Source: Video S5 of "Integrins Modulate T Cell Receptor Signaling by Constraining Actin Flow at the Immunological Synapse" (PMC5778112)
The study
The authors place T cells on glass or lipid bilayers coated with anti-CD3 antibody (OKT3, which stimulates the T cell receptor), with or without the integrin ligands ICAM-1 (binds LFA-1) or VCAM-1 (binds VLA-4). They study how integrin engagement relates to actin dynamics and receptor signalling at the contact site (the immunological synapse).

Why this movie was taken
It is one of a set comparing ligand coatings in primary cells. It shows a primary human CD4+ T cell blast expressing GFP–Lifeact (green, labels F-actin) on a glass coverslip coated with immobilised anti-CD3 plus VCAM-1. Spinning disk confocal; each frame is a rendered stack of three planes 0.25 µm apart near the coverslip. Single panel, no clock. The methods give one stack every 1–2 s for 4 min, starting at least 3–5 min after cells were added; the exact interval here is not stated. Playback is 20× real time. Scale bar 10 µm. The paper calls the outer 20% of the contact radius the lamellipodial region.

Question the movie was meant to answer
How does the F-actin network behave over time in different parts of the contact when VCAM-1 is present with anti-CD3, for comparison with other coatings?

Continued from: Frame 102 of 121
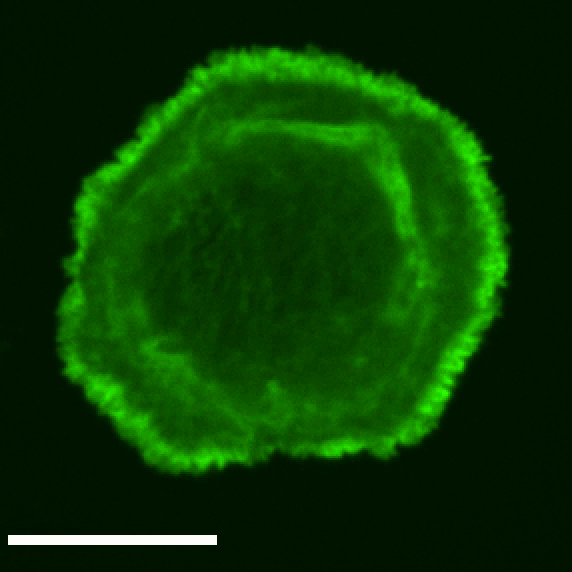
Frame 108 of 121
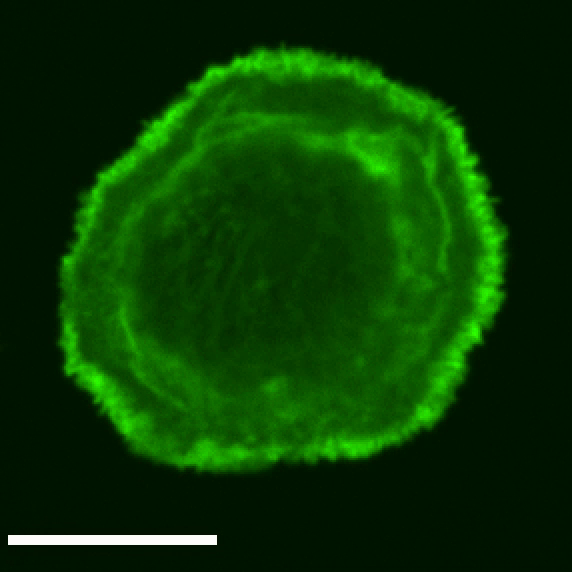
The T cell refills the F-actin-poor band on the right and condenses a new arc from it, while the older angular arc contracts at its corner and loosens along its limb, over about 12 s if the movie spans 4 min. Diffuse F-actin comes first; a faint strand and a separate focus then appear within it and join into a sharp, kinked bundle in about two frames. The bundle moves inward by about 0.4 µm over its first 6 s, the pace of established arcs, so it is probably bundled from network already in flow, with uneven myosin II pull as a likely cause of the kinks.

Inside it, the old corner compacts into a bright patch roughly 0.7 µm farther in, whereas the limb below broadens and fades, consistent with lost crosslinking or disassembly.

On the upper left, strands join into a longer, partly forked arc as the edge outside draws back by up to half a micron. On the lower left, the loosened hook blurs further as a thin arc sharpens along its outer border. The left notch closes and the lower rim fills out, so local edge assembly recovers there. The lower focus stays put.

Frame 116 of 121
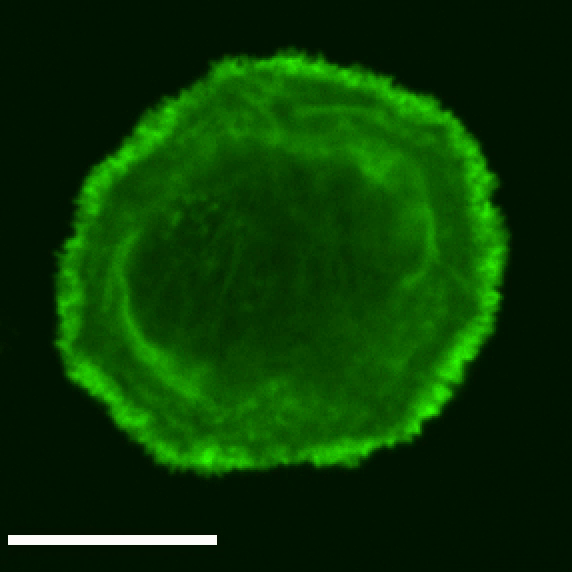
The T cell takes up the slack in its new right arc and goes on drawing it inward, while its older upper bundles loosen, over about 16 s if the movie spans 4 min. The arc's kinks smooth out within about three frames and its middle moves roughly 0.8 µm inward, about 0.05 µm/s, slightly slower than when it first appeared. Its lower end bends into a hook, with a faint strand running from the bend toward the rim; this suggests uneven pull, probably by myosin II, against an anchored or crosslinked point.

The older corner patch dims with little travel, and the upper-left arc breaks into diffuse network, consistent with disassembly or lost crosslinking. Across the top, F-actin refills the poorer band, and a new strand then sharpens outside the old bundle and moves inward as the top edge draws back by about 0.4 µm.

On the lower left, the thin arc thickens, lengthens upward and shifts inward, probably incorporating the loosened hook. Nearby, the edge retracts by about a third of a micron while the upper-left edge advances by a similar amount. The lower focus spreads and dims in place.

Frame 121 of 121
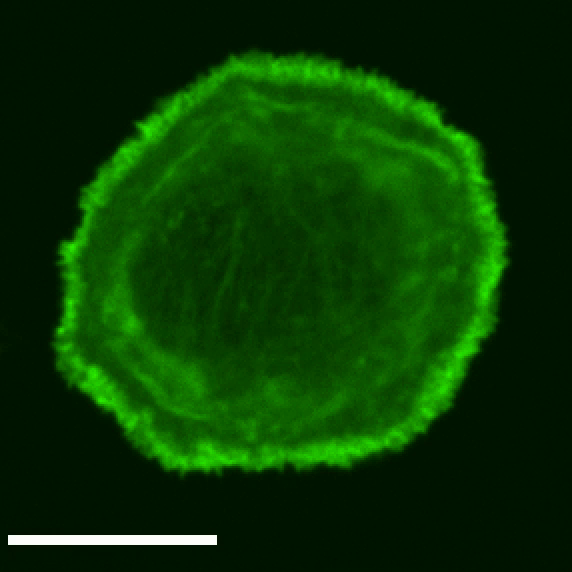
The T cell ends the movie mid-replacement, dismantling its main inner arcs as new ones tighten outside them, over about 10 s if the movie spans 4 min. The right arc stays sharp briefly, then blurs to diffuse F-actin within two or three frames with little travel; its hooked end lasts slightly longer. That fits disassembly or lost crosslinking, not delivery to the centre. The upper strand instead lengthens toward the right rim, brightens and moves up to about 1 µm inward along its middle, probably pulled by myosin II against a slower end near the rim. New straight strands sharpen on the upper left, and a thin arc forms outside the blurring lower-left bundle.

The rim fills out along the bottom and draws back by about 0.5 µm on the upper right, so the spread contact persists around a constantly renewed interior. Whether VLA-4 slows this turnover requires comparison with anti-CD3 alone.

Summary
The T cell treats the anti-CD3/VCAM-1 coverslip as an antigen-presenting surface and maintains a spread contact about 21 µm across while renewing its F-actin. Times assume 2 s per frame. At the edge, a dense rim, probably Arp2/3-built, persists throughout, with local advances and retractions of about 0.3–0.8 µm that leave the contact area nearly constant. It widens on the right around frame 91 (3:00) and is thinner again by frame 121 (4:00). Behind it, arcs repeatedly condense near the rim base, move inward, tighten and loosen, probably under myosin II tension and crosslinking. An early arc dissolves by frame 12 (0:22), a second generation forms by frame 26 (0:50), and sectors link into a nearly continuous ring at frame 66 (2:10). By frame 74 (2:26), new arcs replace its upper and right parts. In the busiest sectors a new arc passes roughly every 35 s, without a strict rhythm, and renewal continues to the end. The centre stays F-actin-poor. In T cells generally, such flow helps carry receptor clusters and load integrins; neither was imaged here.

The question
Partly answered. With VCAM-1 present, the network behaves differently by zone. The lamellipodial rim persists and fluctuates locally; flow within it is not resolved. Arcs form near the inner limit of the lamellipodial region, or deeper from network already moving in, and travel inward at roughly 0.04–0.08 µm/s, usually 1–2 µm and sometimes more, before dissolving short of the centre, where F-actin texture hardly moves. Frames 1, 32, 66, 91 and 121 show this zoning; frames 24–41, 66–83, 84–103 and 105–119 show arc transport and turnover. The companion anti-CD3-only primary cell (Video S4) looks different: it has a broad, radially streaked F-actin belt without the narrow rim or long arcs, and its texture moves inward at about 0.2 µm/s if the interval is the same, against about 0.05 µm/s here. That fits VLA-4 slowing flow, which a review from this field reports for primary T cells and ascribes to drag through talin and vinculin (PMC6156151). One cell per coating cannot establish it, and the structures compared are not identical.

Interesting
First, arcs are mobile from the moment they can be seen, yet often dissolve in place or while still travelling (frames 105–121). Bundling of network already in flow explains the start; loss of crosslinking or severing could explain the end. The motion is clear, the cause uncertain. Co-image myosin II and VLA-4, then test myosin and formin inhibitors.

Second, some foci resist inward transport. The lower focus shifts by no more than about 0.6 µm over 4 min, similar to the slow drift of the whole cell, while arcs around it cover microns; it dims toward the end. Foci in the upper-left interior persist or recur through most of the movie. They could be WASp-dependent foci at TCR microclusters (PMC4355629); confidence is high for position, low for identity. Image TCR and WASp, and deplete WASp.

Third, thin, fairly straight fibres cross the sparse centre. They are clearest from about frame 7 to 53, weaker in the middle of the movie and visible again at frame 121. They might be formin-built filaments supporting the contact or cortex just above it. Their presence is likely, their function unknown. TIRF or super-resolution imaging with formin inhibition would test this.

